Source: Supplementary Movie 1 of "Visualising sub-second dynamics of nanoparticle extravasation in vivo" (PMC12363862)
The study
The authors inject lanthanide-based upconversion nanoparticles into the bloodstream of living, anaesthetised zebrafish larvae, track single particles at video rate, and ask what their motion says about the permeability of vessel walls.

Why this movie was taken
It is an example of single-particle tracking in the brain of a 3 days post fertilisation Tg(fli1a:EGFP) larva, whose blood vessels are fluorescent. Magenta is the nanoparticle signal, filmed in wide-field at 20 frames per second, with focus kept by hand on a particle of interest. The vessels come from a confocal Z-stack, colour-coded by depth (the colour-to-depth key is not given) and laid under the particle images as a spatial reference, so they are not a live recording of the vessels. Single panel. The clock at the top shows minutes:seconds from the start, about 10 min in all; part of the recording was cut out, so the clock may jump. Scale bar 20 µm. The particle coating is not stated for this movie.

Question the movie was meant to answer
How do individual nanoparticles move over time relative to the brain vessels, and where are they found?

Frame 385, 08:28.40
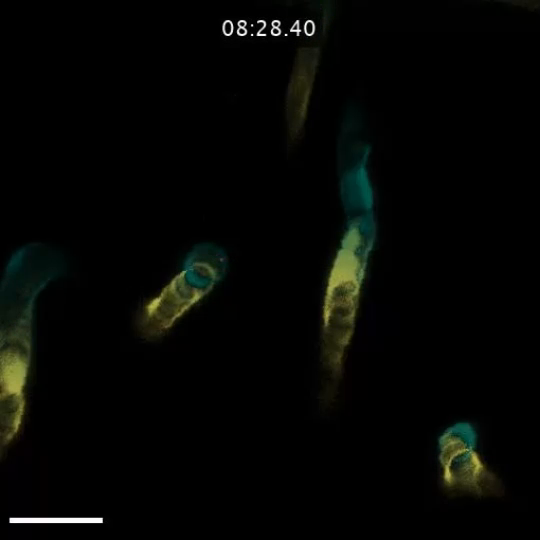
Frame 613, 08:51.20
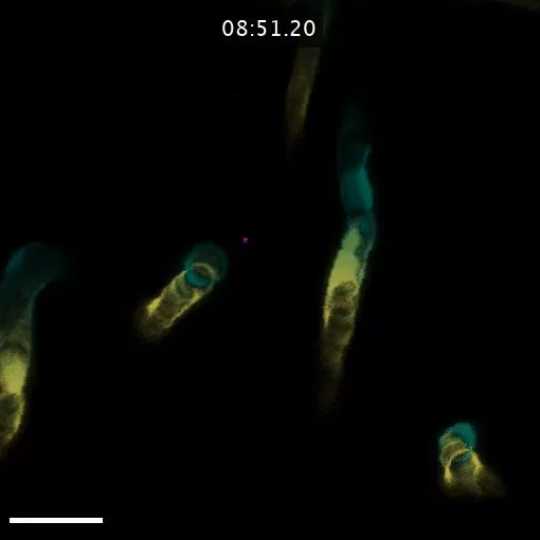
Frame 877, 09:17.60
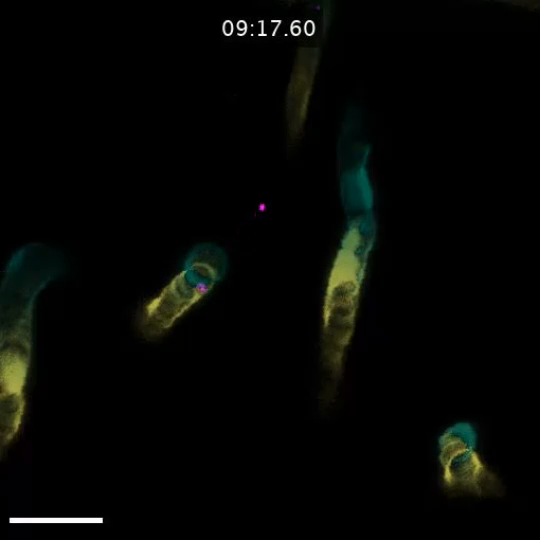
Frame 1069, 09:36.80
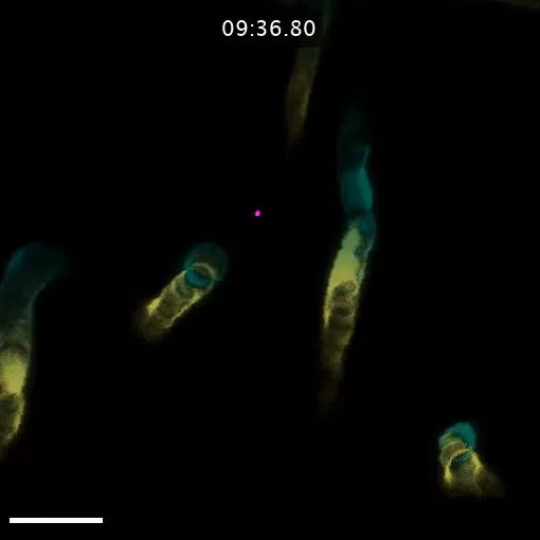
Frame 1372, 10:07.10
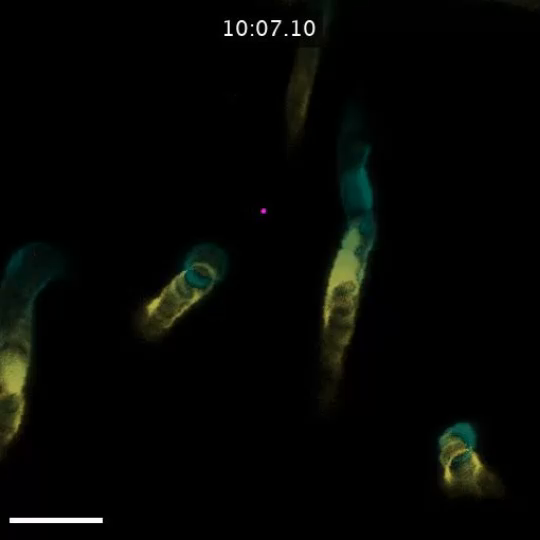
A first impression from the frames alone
The particle appears to pause twice at the same intermediate spot, about 47 s apart. Seen: the outward pause near 09:12 (frame 823) and the innermost wait of the later return trip near 09:59 (frame 1293) lie within about 0.5-1 µm of each other by eye, although the particle travelled about 4 µm farther out and back between them. The notes record both pauses but not that they coincide. Inference: this suggests a fixed feature on the track, such as a constriction or sticky site in an extracellular channel, or a branch, varicosity or organelle docking site in a cell process. Random stalls would not need to coincide, but two pauses could do so by chance.

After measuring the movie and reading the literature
Two nearby pauses, not one shared stopping site
One nanoparticle that had left a brain vessel in a fish larva paused twice about 0.8 micrometres apart, but the two imaged spots are different points and one such near match is not enough to show a fixed stopping site.

Whether the tissue shifted between the two pauses cannot be tested: no other spot stays in place to serve as a reference. Everything below concerns one particle and one pair of pauses.

After leaving the capillary, the nanoparticle moves along a narrow path in the brain tissue, running, pausing and reversing. The first reader noticed that a pause on the way out and a wait on a later inward trip seemed to fall at the same place, and suggested a fixed obstacle or docking site.

Both pauses are real: one at clock 09:12-09:13 and one at 09:58-10:00, with a trip about 4.5 µm farther out in between. Their centres are 0.76 µm apart, or 0.73-0.96 µm with other definitions of a pause. This agrees with the reader's estimate but is well outside the measuring error, so as imaged they are two nearby points. The outbound particle crossed the second point without stopping. On return it came near the first point in a single frame, while turning. The first of its two inward trips waited 0.9-1.3 µm away. The second pause is the innermost turning episode, where any object must slow down.

By my criterion the particle is paused for 70% of the track. The chance of a match this close is 0.12-0.23 on the later outward path, but 0.056 if the whole outward path is the reference. The pair therefore does not need a fixed site and does not exclude a broad one. A deep dip in brightness just before the first pause shows that depth movement or refocusing is mixed in.

Some results favour fixed places. The track has more near pairs than shuffled tracks, though the shuffles ignore its confinement. Near the outer end three pauses lie within 0.14 µm of one another (p = 0.036), a choice made after seeing the data. In Supplementary Movie 3 a later particle rests 0.66 µm from an earlier one's resting place. These are leads; cause and mechanism are untested.

Fig 2 of the source paper plots this trajectory and includes the first pause, but by eye stops at the first arrival at the outer end. Figs 1, 3 and 4 do not show it over time. Stalling at fixed, labelled structures is established for organelles in dendrites (PMC6669925). The reported coincidence is best treated as ordinary run-and-pause motion.

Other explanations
1. A fixed feature about 1 µm wide (constriction, actin-rich patch, branch). For: separation below 1 µm, p as low as 0.056 when the whole outward path is the reference, precedent in dendrites (PMC6669925). Against: no stop at pause 2's point outbound, first inward trip waited 0.9-1.3 µm away, p up to 0.23. About 15%.
2. One exact site made to look like two by tissue drift or depth shift. For: no stationary reference in view, manual focus, brightness dip before pause 1. Against: Methods state that stage and objective drift were minimal, which does not cover movement of the tissue; about 0.8 µm in 46 s of clock would be needed. About 6%.
3. Pause 1 is a projection or focus effect rather than a stall. For: brightness minimum just before it. Against: position fixed for about 1.5 s with spot width unchanged. About 4% as the whole explanation; likely as a contributor.

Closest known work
Nearest opened: PMC6669925 (passages read). Lysosomes and kinesin-driven peroxisomes stall at labelled F-actin patches in cultured dendrites, tested against randomly shifted patches. Same: stalling that depends on place. Differs: labelled structure, many events, neurons in culture; here one unlabelled particle in living fish brain and one pair of pauses. PMC12363862 (opened): source paper, same trajectory including pause 1, no comparison of pause positions and apparently no return trip plotted. Not opened, search listings only: PMC8394669 (transient trapping from a single trajectory), PMC7873188 (pausing at microtubule ends), PMC10242443 (nanoparticle tracking in brain extracellular space). What is left as new: nothing established; the reuse of a stopping place remains an untested lead.

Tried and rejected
Drift test against stationary spots: not possible, no persistent spot. Exact coincidence of the two pauses as imaged: rejected at every pause definition tried (0.73-0.96 µm). Excess of near pairs over block shuffles (42 against about 7, p < 0.005): goes against pure chance, but shuffles wander freely while the real particle stayed long at its outer end, and pairs are not independent, so it does not show sticky sites and does not concern the reported pair. Outer triple (p = 0.036): picked after looking. That site was also revisited within 0.5 µm with slow motion on most passes, but it was crossed at 557.0 s at 1.5 µm/s. Cross-particle case in media-4: one case, dim particle with gaps in its track. Not done: full frame rate (only every third frame is decoded) and digitisation of Fig 2c.

